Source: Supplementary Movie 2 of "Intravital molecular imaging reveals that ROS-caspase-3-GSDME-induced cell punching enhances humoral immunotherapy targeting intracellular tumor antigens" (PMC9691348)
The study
The authors immunise mice against the far-red fluorescent protein tfRFP, then inject B16 mouse melanoma cells that make tfRFP inside the cell. They use imaging in living mice to study how immunity to an intracellular antigen affects tumour cells reaching the liver.

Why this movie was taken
It shows tumour cells in the liver of a tfRFP-immunised mouse during roughly the first hour after injection; separate movies show non-immunised mice. The liver of the anaesthetised mouse was exposed against a coverslip, and tfRFP-B16 cells were injected through the spleen during imaging. Single panel, spinning disk confocal, 20×/0.75 air objective. Magenta is tfRFP, so it marks the tumour cells and any material carrying tfRFP; host cells are not labelled. The methods give 3 µm z-steps and 30 or 60 s intervals, but not which interval applies here. The last frame is stamped 01:11:28 (probably h:min:s); the first has no clock. The white arrow was added by the authors. Scale bar 30 µm.

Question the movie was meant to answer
What happens to tfRFP-expressing tumour cells, and to their tfRFP signal, after they arrive in the liver of an immunised mouse?

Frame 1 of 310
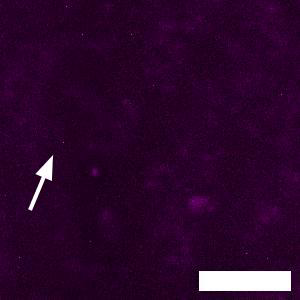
The liver is filmed here as a filter for blood arriving from the gut and spleen. Cells injected into the spleen travel through the portal vein into sinusoids, capillaries usually narrower than a B16 melanoma cell, so tumour cells tend to lodge there. Fenestrated endothelium lines these channels, Kupffer cells sit within them and sample the blood, and hepatocyte plates lie behind. All of these host cells are unlabelled.

tfRFP is made inside the tumour cells, so a filled cell body reports a largely intact membrane. Sudden loss would suggest leakage or lysis, and small tfRFP-bearing pieces would suggest shedding or fragmentation, though bleaching or drift out of focus could also dim a cell. The immunised mouse probably carries antibodies and primed T cells against tfRFP. Antibodies should reach the protein only once it is exposed or released, whereas T cells can recognise its peptides on MHC. The experiment asks whether this immunity alters the cells' fate within about an hour.

For now, no recognisable tumour cell has arrived in this field, including at the site the arrow marks. The tissue gives only a dim haze with a few faint patches, the clearest roughly 6 µm across, smaller than a whole B16 cell. These are probably liver autofluorescence, although out-of-focus tfRFP material cannot be excluded.

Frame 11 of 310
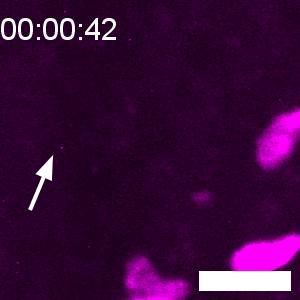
Tumour cells have now reached the liver, and the sinusoids are beginning to catch them. The field was empty of them at 14 s on the movie's clock. By 28 s one bright body lay in it, along with a dim streak that may be a second cell in transit or still below focus. By 42 s three tfRFP-filled bodies were present, one of them some 14 µm beyond the streak. Such arrival is expected of a bolus delivered by portal flow rather than cells crawling in. Two bodies are drawn out to over 20 µm long and about 11 µm wide, and the third is bent. This suggests that B16 cells are being squeezed to fit narrow, branching vessels, although any of these bodies could be two cells pressed together. Whether they are firmly lodged needs later frames.

tfRFP fills the bodies with smooth outlines, so their membranes appear largely intact and immunity has had no visible effect yet. The bent body is dimmer, perhaps from lower expression or a deeper position. The small faint patch stayed put throughout, before any cell arrived, which favours autofluorescence. No cell has reached the arrowed site.

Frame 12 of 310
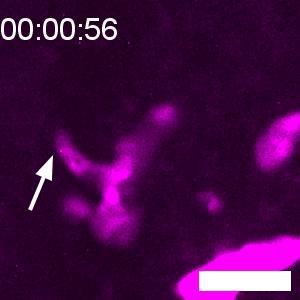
A fresh load of tumour material has been driven into the sinusoids at the arrowed site within 14 s. It forms a branched tfRFP-filled figure about 40 µm across, with arms only 5–7 µm wide meeting at a junction and a broader lump of about 14 µm at one end. This is probably one or more B16 cells pushed by portal flow into a sinusoidal branch point and moulded to its walls. Burst cell contents filling the lumen could look similar, and the dim, blurred arm leaves that open.

The bent body has left its place, so it was not firmly lodged. It may have moved on into this branch or been pushed against the much longer bright mass now beside its former site, probably several packed cells. The upper elongated cell held its position, as an arrested cell should.

A brighter spot now sits about 4 µm from the small stationary patch, possibly a tfRFP-bearing fragment. Nothing here yet separates immune damage from mechanical squeezing.

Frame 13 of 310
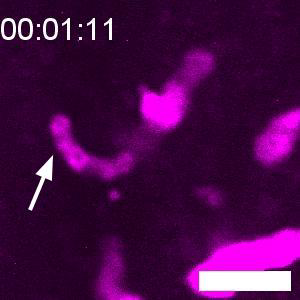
The branched tumour mass has come apart within 15 s, so it was not one firmly lodged body: only its curved limb at the arrow held. Portal flow or pressure from other arriving cells probably drove this, since 15 s is very fast for B16 crawling. The stalk and lump below the junction have cleared, while a bright, notched body about 14 µm wide now fills the opposite branch. It may be that material squeezed through the junction, or a newly arrived cell; the dim body farther below is equally ambiguous.

A tfRFP-bearing piece of about 3–4 µm remains where the narrow stalk was, consistent with a fragment pinched off by shear. In capillary-sized microfluidic forks, circulating tumour cells do shed such pieces without any immune attack (PMC12376581). The curved limb is still about 6 µm wide, and its tip reaches a few micrometres farther, as expected of a cell moulded into a sinusoid. Its retained tfRFP argues against wholesale leakage. The spot beside the stationary patch is dimmer but has not left, so it is probably a small lodged piece.

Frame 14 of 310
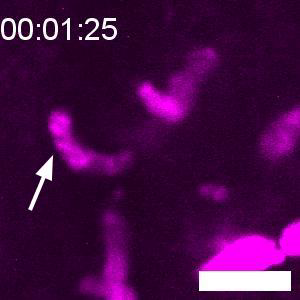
More tumour material is being pushed into the sinusoids, while the curved limb at the arrow stays lodged. Below the junction, a tfRFP-filled column about 7 µm wide has lengthened by roughly 8 µm toward it in 14 s. That is much faster than B16 cells crawl, so flow or pressure from cells behind probably drives it. A short side arm near its base suggests material entering a second branch.

The long bright mass now shows two bodies with a cleft between them, supporting the idea of several packed cells. The notched body has narrowed to a bright strip about 6 µm wide beside a dimmer arm, probably by being moulded into the vessel or partly moving on.

The elongated cell to the right and the pinched-off piece have dimmed, while the stationary patch and the spot beside it now resolve as two bodies almost 4 µm apart. A small focal shift may explain much of this; leakage is not shown. The limb keeps its tfRFP, and its slight displacement matches general tissue movement rather than extension.

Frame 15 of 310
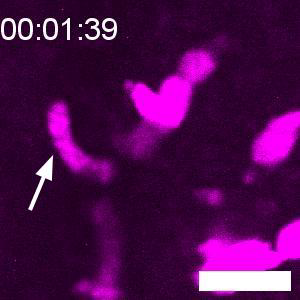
The tumour cells look more stably lodged than the last frame suggested. The elongated cell to the right is again bright and sharp-edged, so its dimming was a focal change and not tfRFP leakage. The notched body has also returned, now about 20 µm across and straddling a vessel fork, with a roundish body of about 12 µm against one lobe. This corrects my reading that it had narrowed or moved on: much of it had probably left the focal plane, although newly arrived cells may have added to the pile.

The curved limb at the arrow keeps its tfRFP, but its dim trailing end has shortened by about 6 µm, through retraction, breakage or a change in depth. The column below it has faded and shifted sideways, so its earlier "advance" may also have been partly focal. A tfRFP-bearing spot near the elongated cell could be a shed fragment, but one frame cannot show that. No immune killing is evident.

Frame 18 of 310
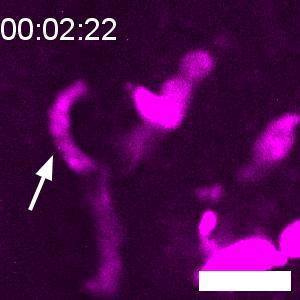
Pressure in the sinusoids is still displacing and reshaping the trapped cells. The curved limb at the arrow has slid along its vessel: its leading tip rounded the bend by roughly 9 µm while its rear withdrew by about 6 µm, mostly in one 14 s step. This corrects my view that it was firmly lodged, and explains its shortening tail better than breakage does. Such a jump suggests a push from portal flow rather than crawling.

The packed mass has steadily extruded a tfRFP-filled knob, about 5 µm wide on a narrower neck, advancing some 9 µm in 43 s. Probably cytoplasm is being forced into a side channel or a bleb; it remains attached, so no fragment has been shed.

The column below the limb now reaches the junction as a dim, soft-edged band, either a deeper cell or leaked tfRFP filling the lumen. The right-hand elongated cell has dimmed and gained a faint tail, but the notched and round bodies dimmed too, so a focal shift remains likely and immune lysis is unproven.

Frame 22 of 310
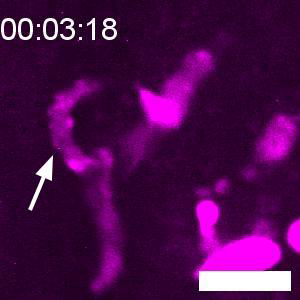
The tumour cells are now deforming slowly instead of being swept along, and the curved limb at the arrow is the first to change in texture. Over 56 s its even tfRFP filling became dimmer and lumpy, with a bright spot on its inner edge that appeared within 14 s and persisted, while its tip crept about 4 µm farther round the bend. Its outline grew by about a tenth as its total signal fell by about a tenth. Most of the dimming therefore looks like the cell spreading thinner along the vessel, with at most slight leakage; blebbing is also possible.

The spot first seen below the right-hand cell at 1:39 still lies in nearly the same place, while the faint tail around it fades. It is thus an earlier small piece that has lodged, not one newly pinched off. The spot beside the stationary patch moved roughly 3 µm away from it, so it is probably tumour debris.

The extruded knob swelled to about 7.5 µm, mainly in the first 14 s, and its neck then thickened, suggesting continued inflow of cytoplasm. A gap now separates the two packed bodies, confirming separate units. Immune involvement remains unproven.

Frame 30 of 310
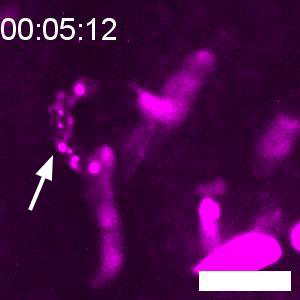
The curved tumour cell at the arrow is disintegrating, so its earlier lumpiness was probably the onset of break-up and not just spreading. Within 15 s its even tfRFP filling became granular along the whole limb, with no measurable loss of total signal. By 43 s gaps had opened, and it then resolved more slowly into fewer, larger beads of 2–4 µm strung along the same vessel. A focal shift could not turn a continuous limb into beads. About three-quarters of the limb's signal remains, probably more because the beads saturate, so tfRFP was mainly gathered into beads and not simply washed away.

Either the cell has pinched into membrane-bound pieces, or its membrane has opened and much of the tfRFP has clumped before escaping. Antibody cross-linking of exposed tfRFP could do the latter and is a guess here; shear or pearling of a stretched cell could do the former. The speed argues against T-cell-induced apoptosis: in B16 cells attacked in the liver, caspase-3 activity follows the sustained calcium influx by about 40 min (PMC7681101).

The column below has rounded and brightened at its upper end and gained a thin cleft, so it may be two bodies. The notched and right-hand cells dim without fragmenting.

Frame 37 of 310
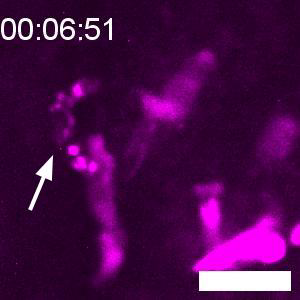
The remains of the ruptured cell at the arrow are now being moved and sorted, not simply left where they formed. Most of its tfRFP-bearing beads slid along the vessel toward the junction, by about 6–8 µm within roughly 30 s, then slowed and piled up against the column there as three lumps of 3–4 µm. Only faint beads line the emptied stretch, while the bead at the far tip stayed within about 2 µm of its place, so some debris may be stuck to the wall or held by a host cell. Open sinusoidal flow would sweep free particles away far faster, so the vessel is probably plugged. An unlabelled Kupffer cell or neutrophil gathering the pieces is also possible, but unproven.

The column has pushed a process about 4 µm wide past the debris, mostly within about 30 s, and the packed mass has filled a side arm, suggesting continued squeezing. Neither shows beading. The notched and right-hand cells lose about another quarter of their signal without fragmenting, while the column brightens. Uniform bleaching cannot do both; leakage from the fading cells or a change in depth could.

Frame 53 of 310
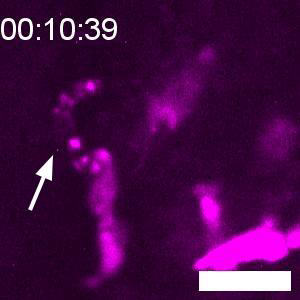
The ruptured cell's debris stays trapped for almost four more minutes while slowly breaking down and shifting, which supports a plugged vessel or a host cell holding it. Of the lumps beside the column, the outermost stays bright, whereas another gradually dims and divides into specks of 1–2 µm. Further fragmentation or handling by an unlabelled phagocyte could do this. The bright bead at the far tip moved about 4 µm along the vessel, mostly within about a minute, so it is not firmly stuck.

The column's process pulled back by about 5 µm and rounded into a bright cap. Its earlier advance was therefore reversible, perhaps through falling pressure or cortical contraction. A waist now separates its two parts, strengthening the two-cell reading, and its lower end puts out a short, dim tail.

The knob extruded from the packed mass has begun to fade, and the neck joining it is now only haze, so it may be leaking, pinching off or sinking out of focus. The notched body acquired a sharp, bright-rimmed indentation within the last 43 s, possibly early blebbing or an unlabelled cell pressing in. Its dimming nearly stopped after 8:45, without beading, so leakage, depth and bleaching remain unresolved.

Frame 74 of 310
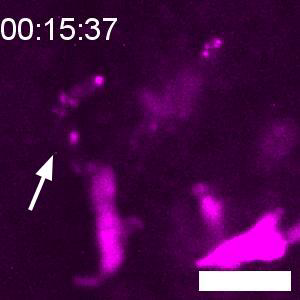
Fragmentation probably reaches a second tumour body. At the upper end of the notched mass, a smooth, dim body brightens from about 14:40, is uneven by 15:08, shows two lumps within its own outline at 15:23, and is three tfRFP-bearing beads of 2–3 µm by 15:37. This resembles the arrowed cell's break-up. Its total signal rose by about a quarter, however, and two similar pieces crossed the field's edge about 30 µm away at 14:54 and were gone 14 s later, so arriving debris, free or carried by an unlabelled leukocyte, remains possible.

The notched body loses its indentation within about 40 s, so that was probably not a lasting bleb, and it thins to haze. The column brightens over the same minutes, which rules out uniform bleaching; leakage or greater depth remains possible.

At the arrow, most debris beside the column disappears between 13:57 and 14:54, so trapping was temporary. Clearance by flow or by a host cell fits better than steady decay. The tip bead creeps another 3–4 µm.

The column withdraws its cap but extends a side arm and its lower tail, and the packed mass draws up into a peak. Both reshape without beading.

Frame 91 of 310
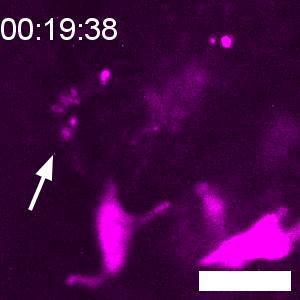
The column-shaped tumour cell now behaves like a live, intact cell reorganising itself in the sinusoids. Its side arm grows by roughly 9 µm, mostly between 17:02 and 18:56, into a slender process ending in a small bright tip, probably following a side channel. Meanwhile its upper end rounds into a knob, then tapers into the main body, which shortens and widens from about 7 to 11 µm. Slow, opposed extension and withdrawal suggests actomyosin contraction and protrusion, although portal pressure could contribute. Because the waist disappears as the knob merges, I now favour one constricted cell over two. The column's summed signal is now about twice its value at 1:53. New synthesis is unlikely to double tfRFP in 18 min, so the cell has probably thickened or settled into the focal plane. Gross lysis is unlikely, but a depth change in the tissue could also explain part of its neighbours' fading.

The beads above the faded mass repeatedly separate and regroup yet stay together, shifting only a few micrometres. They may be cargo of an unlabelled phagocyte, but tethered debris is possible. The arrowed cell's debris also persists: its middle bead creeps about 5 µm away from the column, with a second piece now beside it.

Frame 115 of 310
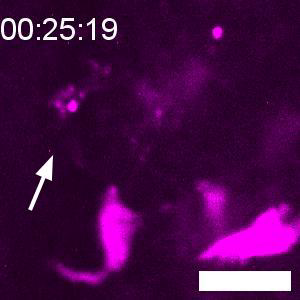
The column-shaped tumour cell is still remodelling as an intact cell: it withdraws one process while lengthening another. Its side arm, about 13 µm long, shortens progressively from the tip between 19:38 and 22:29, leaving only a shoulder by 23:25. This is probably actomyosin-driven retraction, though part of the arm may have left focus. A faint spot now near the former tip could be a piece left behind. The lower tail fluctuates, then curves some 6 µm farther along its vessel.

The arrowed cell's debris, by contrast, is being consolidated. The lower beads join the upstream specks, mostly by 21:32, making a cluster about 10 µm wide around one bright bead, as phagocytic vesicles would look; an unlabelled Kupffer cell or neutrophil is likely but unproven. The tip bead fades to specks while others stay bright, so breakdown or a depth change fits better than bleaching. The beads above the faded mass merge or overlap into one, which drifts about 3–4 µm.

The thin arm trailing from the faded notched mass has broken into a few sharp specks of 1–2 µm. Because these are in focus, real loss of diffuse tfRFP is likely there, although the mass itself could still lie deeper.

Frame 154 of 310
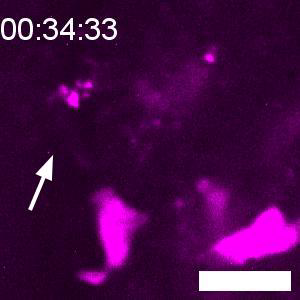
The arrowed cell's debris now behaves like cargo inside one moving carrier. Its tfRFP-bearing beads change neighbours at every look, pairing, forming an arc and spreading again, yet over nine minutes they stay within about 12 µm and the group hardly travels. Vesicles shuffled inside an unlabelled phagocyte, probably a Kupffer cell or neutrophil, would do this; a tethered clump turning in a plugged vessel is less likely but not excluded. The beads remain bright, so degradation is not evident.

The bead above the faded mass moves about 6 µm toward it within 85 s, then nearly stalls before creeping 2–3 µm farther. This stop-and-go motion suits transport by a leukocyte better than steady flow, but intermittent flow could mimic it.

The column stays brightly filled and motile. Its side arm shoots out again between 26:44 and 27:27, then is drawn in over about four minutes, while its tail shortens steadily by about 8 µm behind a narrow neck. Fast extension and slow withdrawal suit protrusion followed by contraction. The packed mass retracts its pointed end by about 4 µm after 32:53. Neither beads up, so visible fragmentation remains selective.

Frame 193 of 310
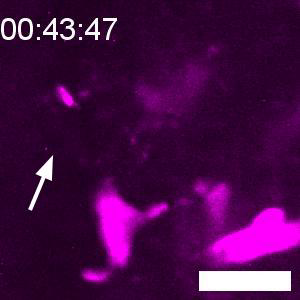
The tumour debris is being parted out and partly removed, while the filled tumour cells keep remodelling. The arrowed cell's beads string out over about 18 µm by 36:12, separate into two groups by 37:37, and the group nearer the faded mass moves off and has gone by 39:03. This weakens my single-carrier reading: two phagocytes may have held the beads, or loose pieces were swept off or left focus. The remaining two beads close into one rod roughly 8 µm long that barely moves, as cargo compacted in a resident Kupffer cell or a stuck clump would behave.

The bead beside the faded mass reverses about 9 µm within 99 s, parks for about five minutes, then vanishes within one 14 s step just before 41:00. By 41:40 a dimmer piece lies about 11 µm farther from the mass and soon goes too, so the bead was probably carried off. Reversal, pausing and departure suit leukocyte transport, but oscillating flow is possible.

The column shoots its side arm out by about 10 µm between 37:37 and 39:03, then shortens it by about 4 µm into a thicker tip on a narrow neck. This fits protrusion followed by contraction, perhaps aided by pressure. Its filling stays strong, as does the packed mass's, so general lysis remains unlikely.

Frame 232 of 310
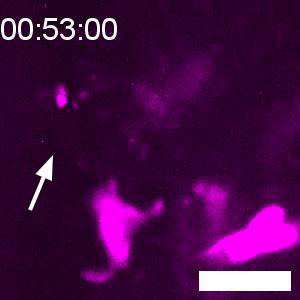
The surviving tumour cells keep remodelling slowly, while the arrowed cell's remains stay compact and almost in place. Over nine minutes the tfRFP-bearing rod turns by roughly 35° about its upper end and shortens slightly. From 46:51 a separate speck sits near where its lower end had been, so a small piece may have detached. Cargo being repositioned in an unlabelled, largely stationary phagocyte would fit, but a tethered clump pivoting in weak flow remains possible. The rod stays bright, so digestion is not evident.

The column stretches its side arm into a thin strand at 48:31, then gathers it back into a swollen tip by 49:56, while its blunt upper end forms a narrow projection that persists. The packed mass gradually extends its tapered end by about 3 µm. Such local, opposed changes favour cortical activity over one shared pressure pulse. Both bodies remain strongly filled. The column's tail dims and thins late, but leakage cannot be separated from a depth change.

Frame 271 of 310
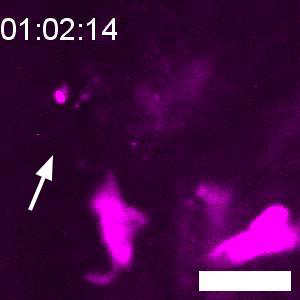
The surviving column-shaped cell is still remodelling without breaking up, while the arrowed cell's remains round up in place. The column's side arm loses its swollen tip, draws into a thin strand that reaches about 3 µm farther by 57:30, then fades from its outer half and is reduced to a shoulder by 1:00:49. Retraction by cortical contraction is likely. The strand may instead have thinned out, left focus or broken, but no detached bead appears. The upper end then sharpens and lengthens by about 2 µm, so protrusion continues elsewhere on the cell. The packed mass loses about 3 µm of its tapered end, mostly after 57:30, undoing its earlier extension. Both keep strong tfRFP filling, so gross leakage remains unlikely.

The tfRFP-bearing rod shortens to a compact body with a dimmer upper lobe and barely moves, while its neighbouring specks persist. Cargo held in a stationary, unlabelled phagocyte would look like this, as would a stuck clump. Its brightness gives no clear sign of digestion.

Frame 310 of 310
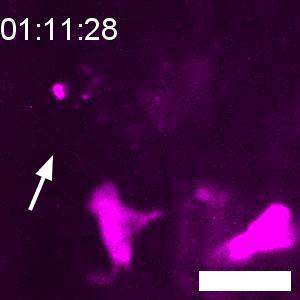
The column-shaped cell ends the movie still protruding, so it has outlived the arrowed cell's break-up by over an hour. Its side arm regrows by about 4 µm into a slender strand in two bursts, one before 1:06:58 and one after 1:09:49, with a stall between. Over the same interval its pointed upper end pulls back by 2–3 µm and turns blunt. Such opposed movements again suggest cortical contraction and protrusion. The packed mass loses most of its tapered end late on, by retraction or a depth change.

Neither body fragments, but their tfRFP looks saturated on display, so my earlier arguments against leakage exclude only a large loss. The column's curved tail, the notched mass and the dim body beside the packed mass all fade further, so slow leakage, bleaching or greater depth remain possible.

The arrowed cell's debris stays a bright, compact body about 5 µm long, shifting only 1–2 µm, as retained phagocytic cargo or a stuck clump would. Immune killing is plausible here, but proof needs labelled host cells and the non-immunised comparison.

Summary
Portal flow delivers B16 cells from the spleen to the liver, where narrow sinusoids trap and mould them. The field was empty at 14 s, held its first tumour cell by 28 s, and was crowded by 1:39. Pressure then kept sliding and squeezing them: the arrowed cell, stretched to about 6 µm wide, moved along its vessel with its tfRFP filling intact. It became lumpy by about 3:20, turned granular along its whole length within one 14 s step, and by about 5:10 had broken into beads of 2–4 µm. At least three-quarters of its signal stayed, so tfRFP was mostly gathered into beads. Its debris slid toward the junction (6:51), was partly lost by 14:54, regrouped by 21:32 and persisted as one compact body at 1:11:28. A small body at the end of the notched mass probably beaded the same way at about 15:20.

Neighbouring cells fared differently. The notched mass and right-hand cell lost about 60% and 70% of their signal by 8:45, then levelled off; the notched mass's trailing arm became small specks. The packed mass's extruded knob faded too, but its main body stayed filled. The column-shaped cell extended and withdrew processes until the end.

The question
The movie answers this partly. It clearly shows one tumour cell changing from evenly filled (frame 15) to beads (frames 30 and 37), with some tfRFP-bearing debris staying in the liver for over an hour (frames 154 and 310). Visible break-up was selective. The notched and right-hand cells faded while the column brightened, which rules out uniform bleaching; leakage and depth change remain.

The companion movies help. In a non-immunised mouse (Movie S4), one cell lost almost all its tfRFP in about 4 min and left no beads. In another (Movie S3), fragments pinched off although many cell bodies stayed filled for over an hour. Fragments therefore do not require immunity, but whole-cell conversion to lasting beads was not seen in those two movies. With so few cells this is suggestive only, and host cells are unlabelled here.

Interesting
1. The arrowed cell broke up within minutes; in B16 cells attacked by T cells in the liver, caspase-3 activity follows calcium influx by about 40 min (PMC7681101). Squeezing may have opened its membrane, letting antibodies clump the tfRFP before it escaped. A companion movie from an immunised mouse (Movie S7) fits this: one cell lost about three-quarters of its GSDME-GFP over 20 min while tfRFP gathered into beads. Clumping is still a guess, since that GFP is fused to a membrane-pore protein. Transferring immune or control serum into naive mice, with an inert cytosolic protein and a membrane dye in the tumour cells, would test it.

2. The debris regrouped, partly departed and then compacted almost in place. A resident Kupffer cell may hold it, perhaps with a mobile leukocyte removing some; Kupffer cells engulf antibody-coated B cells within minutes (PMC5048169). My confidence is moderate, since a tethered clump or plugged vessel remains possible. Labelling Kupffer cells and neutrophils, flowing a plasma tracer and depleting each cell type would test this.

3. The column repeatedly extended and withdrew a side arm of up to roughly 13 µm. An arrested cell may probe side channels or begin leaving the vessel. I am fairly confident of active remodelling but not of its purpose. Labelled endothelium and an F-actin reporter, imaged as z-stacks, would help.

